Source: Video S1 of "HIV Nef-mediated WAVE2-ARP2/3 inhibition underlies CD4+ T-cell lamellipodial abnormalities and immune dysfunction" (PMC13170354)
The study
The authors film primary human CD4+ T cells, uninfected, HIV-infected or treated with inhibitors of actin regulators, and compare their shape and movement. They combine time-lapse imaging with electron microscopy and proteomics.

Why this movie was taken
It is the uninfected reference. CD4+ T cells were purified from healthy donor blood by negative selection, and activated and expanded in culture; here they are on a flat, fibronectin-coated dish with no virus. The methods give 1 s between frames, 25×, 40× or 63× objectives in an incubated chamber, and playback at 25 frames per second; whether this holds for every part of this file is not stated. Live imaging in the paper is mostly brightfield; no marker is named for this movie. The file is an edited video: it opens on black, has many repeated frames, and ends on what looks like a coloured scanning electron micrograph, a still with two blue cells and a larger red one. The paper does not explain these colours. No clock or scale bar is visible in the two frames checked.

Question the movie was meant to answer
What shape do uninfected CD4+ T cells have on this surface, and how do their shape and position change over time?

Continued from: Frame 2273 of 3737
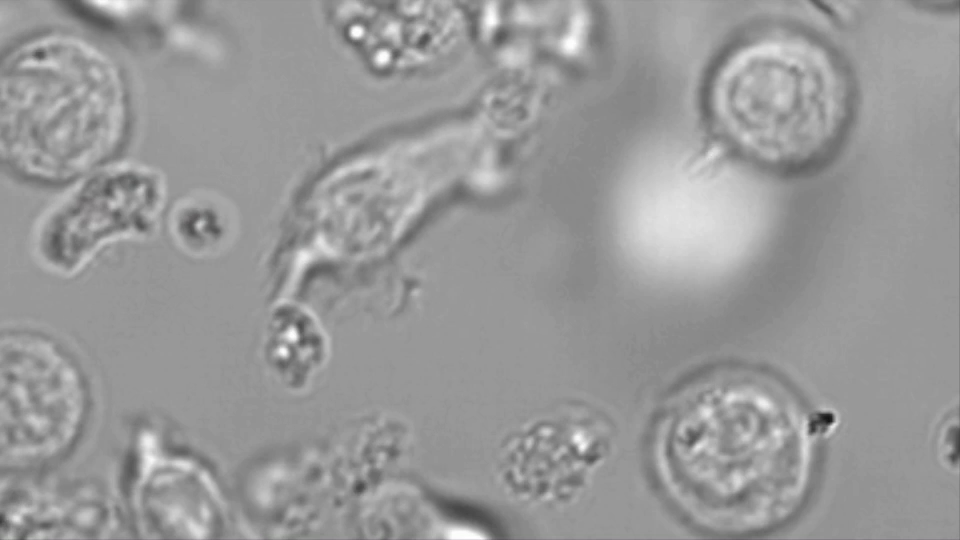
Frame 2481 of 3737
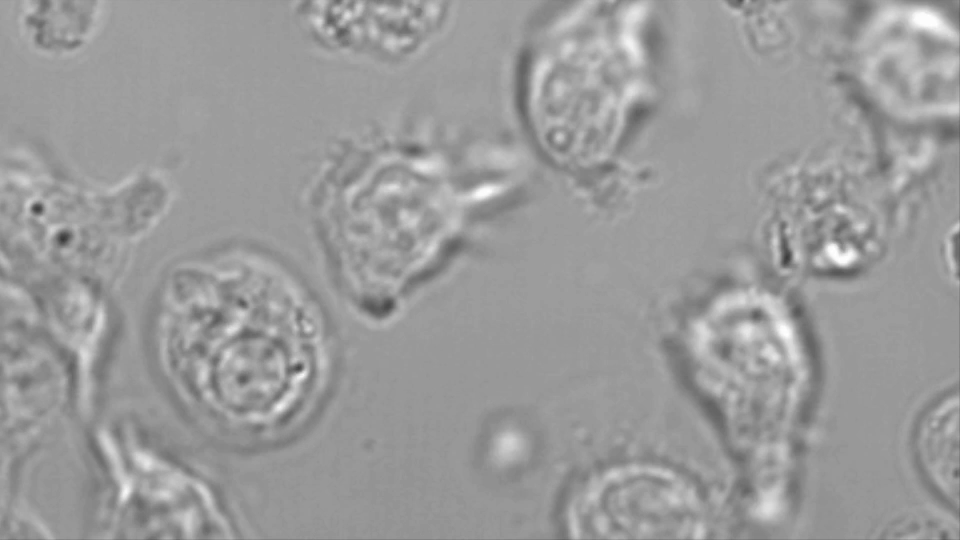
One CD4+ T cell here makes and loses polarity twice from a nearly spherical start. The sphere that bore two short spikes becomes pear-shaped with a ruffled end, shortens to a round body with a compact tuft, elongates again and flattens against the edge of the large sphere, then rounds up once more. The site of the spikes grew into a membrane-rich pole the first time. Arp2/3-driven protrusion with waxing and waning cortical contraction could explain this stop-and-go course. Because this is the wide field enlarged, it adds a rounding to the polarization seen there: shape in that field is fluctuating, not moving one way.

The large sphere drifts about three of its own diameters yet stays essentially round, so displacement does not require polarity. Late on, a cell marked by two dark vesicles flattens and moves away from its persistent knob, outpacing that sphere by about a third of a sphere diameter. This fits front-led crawling with a trailing uropod, but drift runs roughly the same way and is unequal. Other cells' knobs and tails point in different directions, again favouring polarity set cell by cell. No clock is visible, so rates remain unknown.

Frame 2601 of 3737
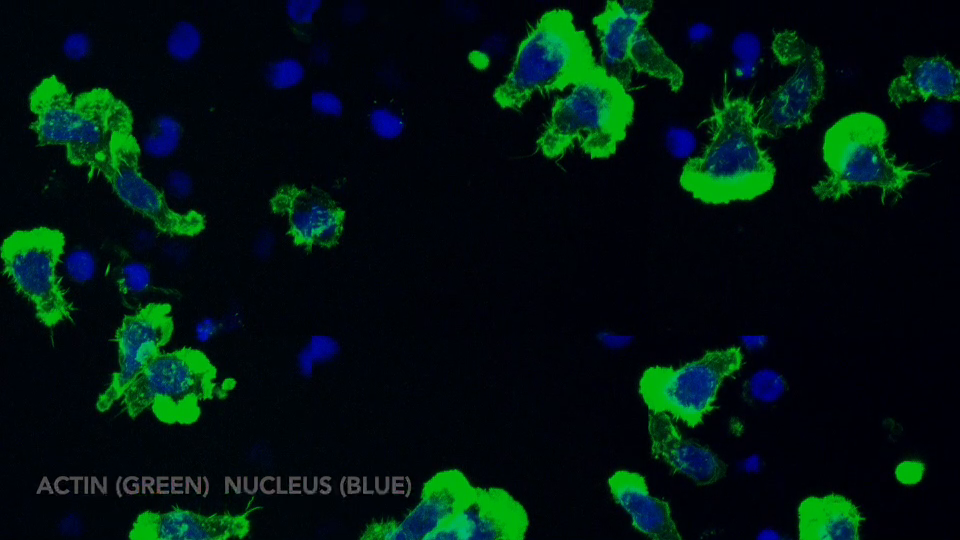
Actin staining now supports the earlier inference that these CD4+ T cells build an actin-rich front. In many polarized cells, actin fills a broad crescent or fan, the nucleus sits just behind it, and a narrower, fainter end opposite bears fine spikes. Arp2/3-branched networks would probably give such dense fans, although no regulator is labelled and the brightest fronts look saturated, which hides differences between them. The spikes could be retraction fibres or filopodia.

Nearby crescents face opposite ways, again favouring polarity set cell by cell. Some cells carry several actin lobes, consistent with competing fronts, while a few elongated cells stain weakly and lack a strong fan, so elongation does not always come with an actin-rich front.

Many other nuclei have only a patchy rim or scattered puncta of actin, several-fold dimmer than in the fan-bearing cells, or none above background. Their nuclei cover little more than half the area of the others, so condensed, dying cells are likely for many, matching the granular bodies in the live views. A round, unspread cell would also show a smaller nucleus, so some may be spheres. All cells shift together as the view pans, so nothing here is migration.

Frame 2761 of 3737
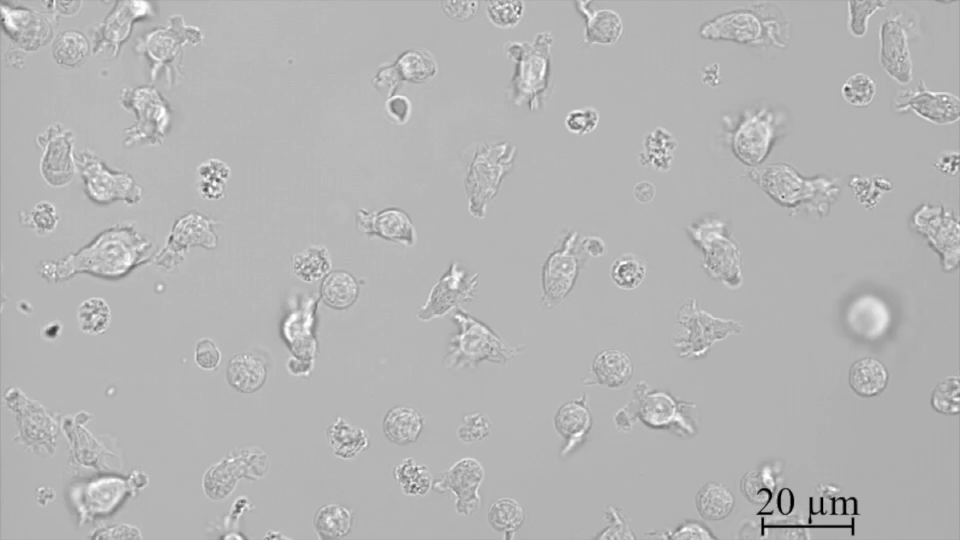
These CD4+ T cells can hold polarity while joined to one another. In a new brightfield clip, three blurred, bright cells, probably above the focal plane, come into focus as an elongated cluster. Two stay in contact by their narrow or rounded ends while ruffled membrane works outward from the opposite ends, suggesting rear-to-rear adhesion with fronts pointing apart. In other T cells, uropods concentrate adhesion molecules such as ICAMs, which could form this link, though no marker tests that here. The third cell bends, shortens, then keeps a ruffled end opposite a knob and separates from the pair.

Once in focus, the pair shifts by about 23 µm, against about 14 µm for a nearby granular body and less for a sphere. Drift runs the same way, so crawling is possible but unproven.

Other blurred cells carry tails, so my earlier link between raised position and round shape was too simple. Many spheres in focus remain smooth, so reaching this plane does not ensure polarization.

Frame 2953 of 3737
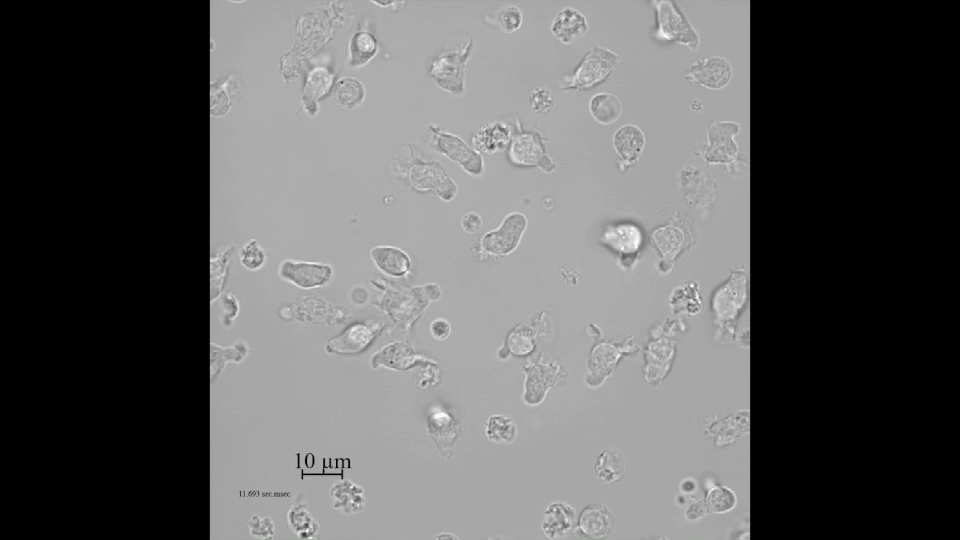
These CD4+ T cells remodel strongly without losing polarity, and one gives clearer evidence of crawling. In an enlarged replay of the previous field, a cell with a broad, ruffled end opposite a narrow one moves more than 1.5 sphere diameters toward its broad side, across the drift of its neighbouring sphere. That fits an actin-driven front gripping fibronectin and a trailing, myosin-contracted uropod.

The joined pair, the same one described before, stays connected by narrow or rounded ends while its axis bends. One partner shortens, then elongates again, its ruffles still facing outward, so the link probably acts as a flexible rear adhesion. A third cell comes close, then lies apart. This is one event seen twice, not independent support.

The new field, clocked at 11.7 s, is mostly polarized. Many knobs or smooth ends face a similar way with ruffles opposite, though several cells differ. This weakens my claim that axes are set purely cell by cell: a shared cue such as flow could bias them.

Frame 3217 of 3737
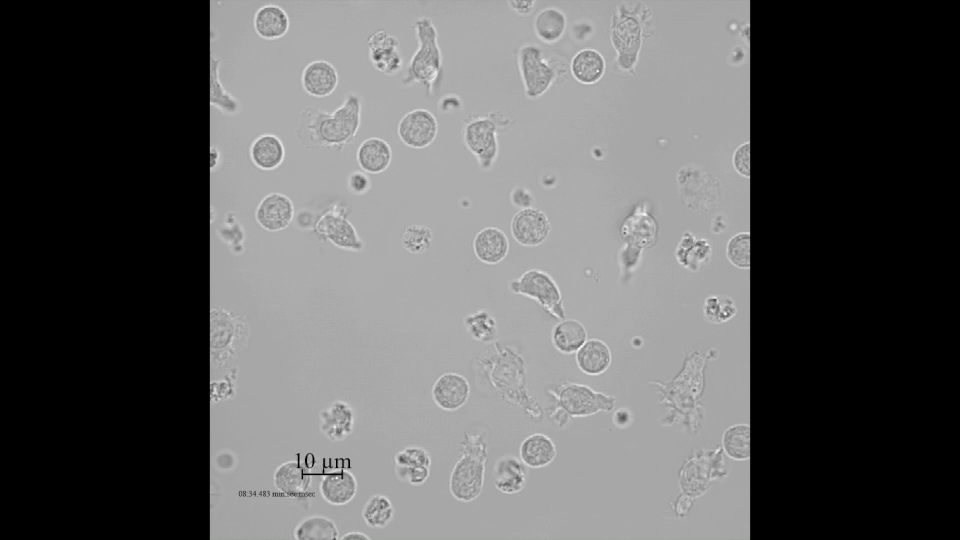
Many CD4+ T cells are losing polarity over about eight minutes on the clock. A mostly polarized field becomes one rich in smooth spheres, roughly five rising to more than fifteen. Drift brings many in, but at least four cells round up in view: two become pear-shaped, then round with a small tuft, then smooth, and two others go from elongated to fringed and round. The change from elongated or pear-shaped to round takes about a minute or less, and these cells were not seen to polarize again. The likely cause is front collapse and membrane resorption as uniform cortical tension takes over. So many conversions make mitosis unlikely; a shared stress such as light, cooling or pH change is possible but untested.

Other cells stay polarized. One, probably followed correctly, advances ruffles-first with its knob trailing, outrunning nearby spheres by about 15 µm, which supports crawling. The bright raised cell stays near a fixed, flat granular body while spheres drift past, then elongates into focus, so it is probably anchored.

The trend toward polarization I reported earlier is therefore not the general direction of change.

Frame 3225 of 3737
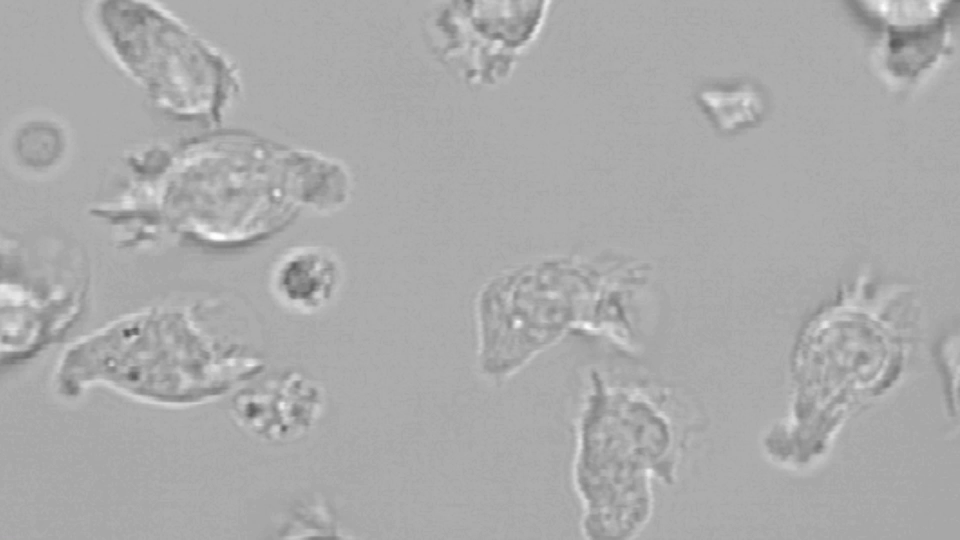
These CD4+ T cells remodel within a single 11.7 s clock step, so rapid shape changes can be missed between frames of this field. The raised cell that had elongated into focus is again a bright, round body, losing its upper protrusion but keeping its tail. Its descent was therefore not lasting; the tail may tether it while the body lifts or cortical tension pulls it in. Nearby polarized cells bend and form new lobes, whereas most spheres hold their shape.

The movie then returns to clock zero and enlarges part of the same field, so the mostly polarized cells shown are those present before the rounding, not cells that recovered. Several have thin, ruffled membrane opposite a knob or tapered end. In two, a rounded outline, probably the nucleus, lies just behind the ruffles, matching the actin-stained cells. Another has stiff-looking spikes opposite a smooth lobe, so its front is uncertain. One cell carries paired dark vesicles and a knob, which make it easy to follow.

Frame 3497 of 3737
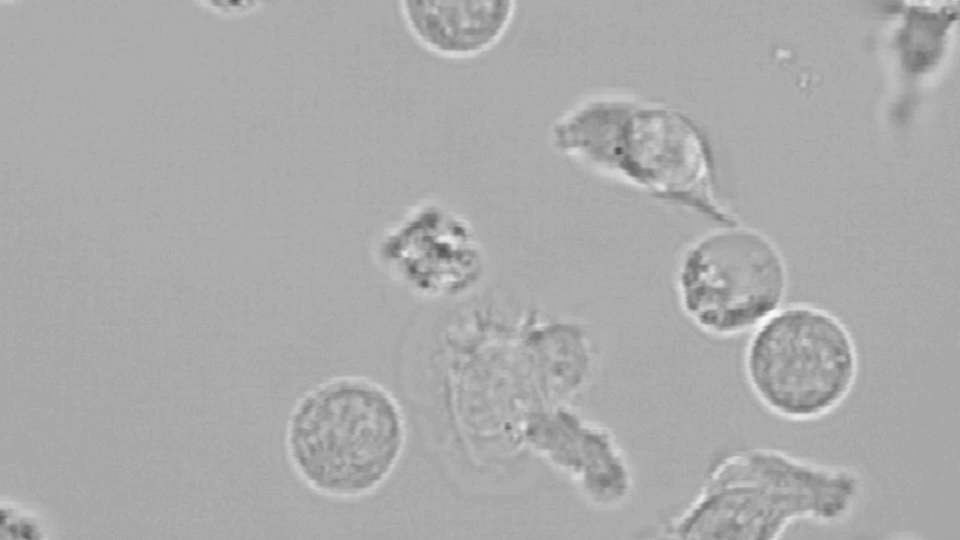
Two CD4+ T cells are followed rounding up in stages, in the enlarged view of the field already seen to lose polarity. A ruffled cell becomes a fringed sphere within about 55 s and is still finely fringed more than two minutes later. A knobbed, elongated cell rounds beside it within about 45 s and then turns smooth. Front and rear thus collapse before the surface folds disappear, as if cortical tension rounds the body first and folds are resorbed later. Most other spheres drift in from outside, so conversion explains only part of their increase. One contains a large clear region with its granules pushed aside, perhaps a vacuole in a dying cell.

Meanwhile, the cell with paired dark vesicles moves about 32 µm in five minutes, broad side leading and knob trailing throughout. A granular body beside it is carried only about 16 µm, in a different direction, so the cell gains about 26 µm on the drift, roughly 5 µm per minute. That strongly supports crawling. A raised cell stays put, probably tethered. Late on, another cell spreads an extremely thin sheet, probably Arp2/3-built, opposite a rough, uropod-like arm, though a second cell may overlap it.

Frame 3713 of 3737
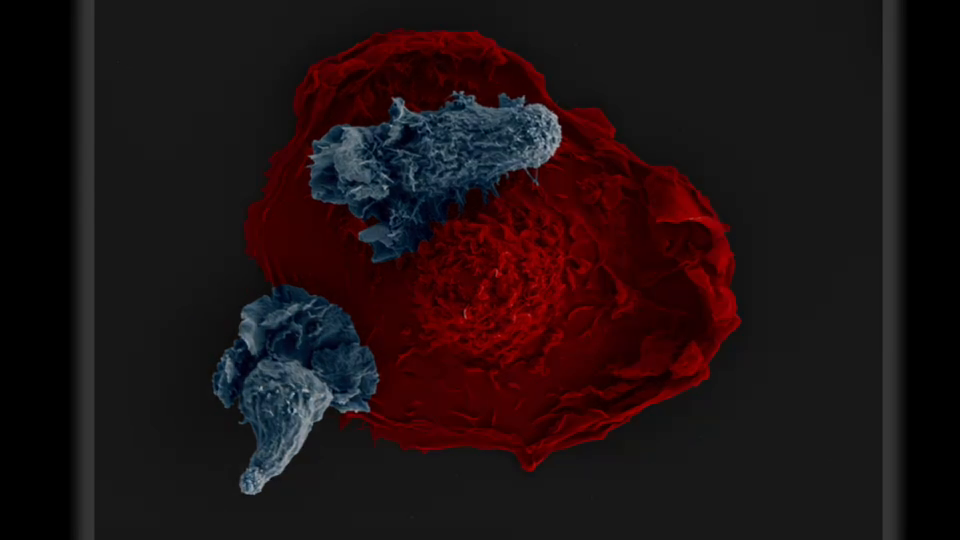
The final still shows T-cell polarity beside a very different actin-driven shape. Of the two smaller cells, probably CD4+ T cells, one opens into a fan of overlapping ruffles opposite a tapering, knob-tipped stalk, the lamellipodium-and-uropod layout seen throughout. The other has ruffled sheets at one end, a rounded, microvillus-covered end opposite, and spikes along its flank. It appears to lie on the large neighbour, and the first cell's fan meets that neighbour's margin, so T-cell polarity can coexist with cell contact, whether or not the neighbour guides it.

The large cell is about twice as long as the T cells and spread flat, with folds crowded over its centre, probably above the nucleus, and curled ruffles around much of its edge. A macrophage or other adherent myeloid cell is likely, perhaps left after purification, but its identity is not given. Such ruffles can take up fluid by macropinocytosis, which a fixed cell cannot show.

Only the view widens and fades, so nothing here tests movement.

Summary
Activated CD4+ T cells switch among smooth spheres, polarized crawlers and lobed intermediates. Polarized cells bear a broad, ruffled front, a central nucleus and a narrow, knobbed rear. Fixed cells match this plan: lamellipodium and microvillus-rich uropod (frame 241), cleft nucleus facing an arm that can hold mitochondria (942–1835), and actin-filled fans ahead of the nucleus (2601). From other work, Arp2/3 probably builds the front and myosin II retracts the rear; the movie tests neither.

Most live close-ups enlarge the wide clip shown just before, from its start, so they add detail and not new cells. Over seven clocked minutes (393–617, enlarged at 624–841), one sphere polarized within about 70 s and one elongated cell rounded over three minutes, while most spheres drifted. Elsewhere fronts split, merged and collapsed (1037–1205); one field became more polarized (1933–2143), though a cell in it polarized and rounded twice. Another lost polarity over about eight clocked minutes, spheres rising from about five to more than fifteen, partly by inflow (2953–3217). The clips form no single time course.

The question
Partly answered. Shape is clear: the uninfected population is mixed, with smooth spheres about 9 µm across beside polarized cells roughly 15–20 µm long, and lobed or tufted intermediates (393, 1625, 2761). Shape is reversible within a minute to a few minutes: single cells were followed polarizing (701–736, 1996–2010) and rounding (694–792, 3263–3333), while many spheres stayed unchanged. Position is less clear. Drift carries spheres and debris, so raw displacement overstates migration; the best evidence for crawling is front-first movement across or ahead of drift, about 19 µm in 95 s by one cell (792–841) and about 26 µm beyond the drift in five minutes by another (3228–3382). Population speed, persistence and the normal polarized fraction remain unmeasured. Without infected or inhibitor-treated cells, no effect of HIV can be judged.

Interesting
1. Paired cells stayed joined at narrow or rounded ends while ruffles faced outward (2633–2773, enlarged at 2822–2941; one event). Uropods may adhere through ICAMs, which other T cells concentrate there [PMC2276041]; incomplete division is an alternative, though the cells settled into view from above already clustered. Confidence is moderate for the link, low for its cause. Test: stain ICAMs, LFA-1 and midbody markers, block LFA-1, and trace cell lineages.

2. At least four cells rounded in view, each in about a minute or less, and fringes outlasted the elongated shape in two (3217–3497). Actin fronts may collapse before folds are resorbed, perhaps under light or temperature stress. Confidence is high for rounding, moderate for the order, low for cause. Test: image LifeAct and a membrane dye while varying light and temperature, with viability dye and myosin II inhibition.

3. In sections, the nucleus is cleft toward an arm that often holds mitochondria (942–1835). In other T cells mitochondria gather in the uropod [PMC3428288] and the microtubule-organizing centre lies behind the nucleus [PMC2928276], so a centrosome or squeezing by actomyosin could shape the cleft. Confidence is high for the cleft, low for mechanism, since few cells were shown and section plane matters. Test: serial-section EM, and live nucleus, centrosome and mitochondria labels with nocodazole or blebbistatin.

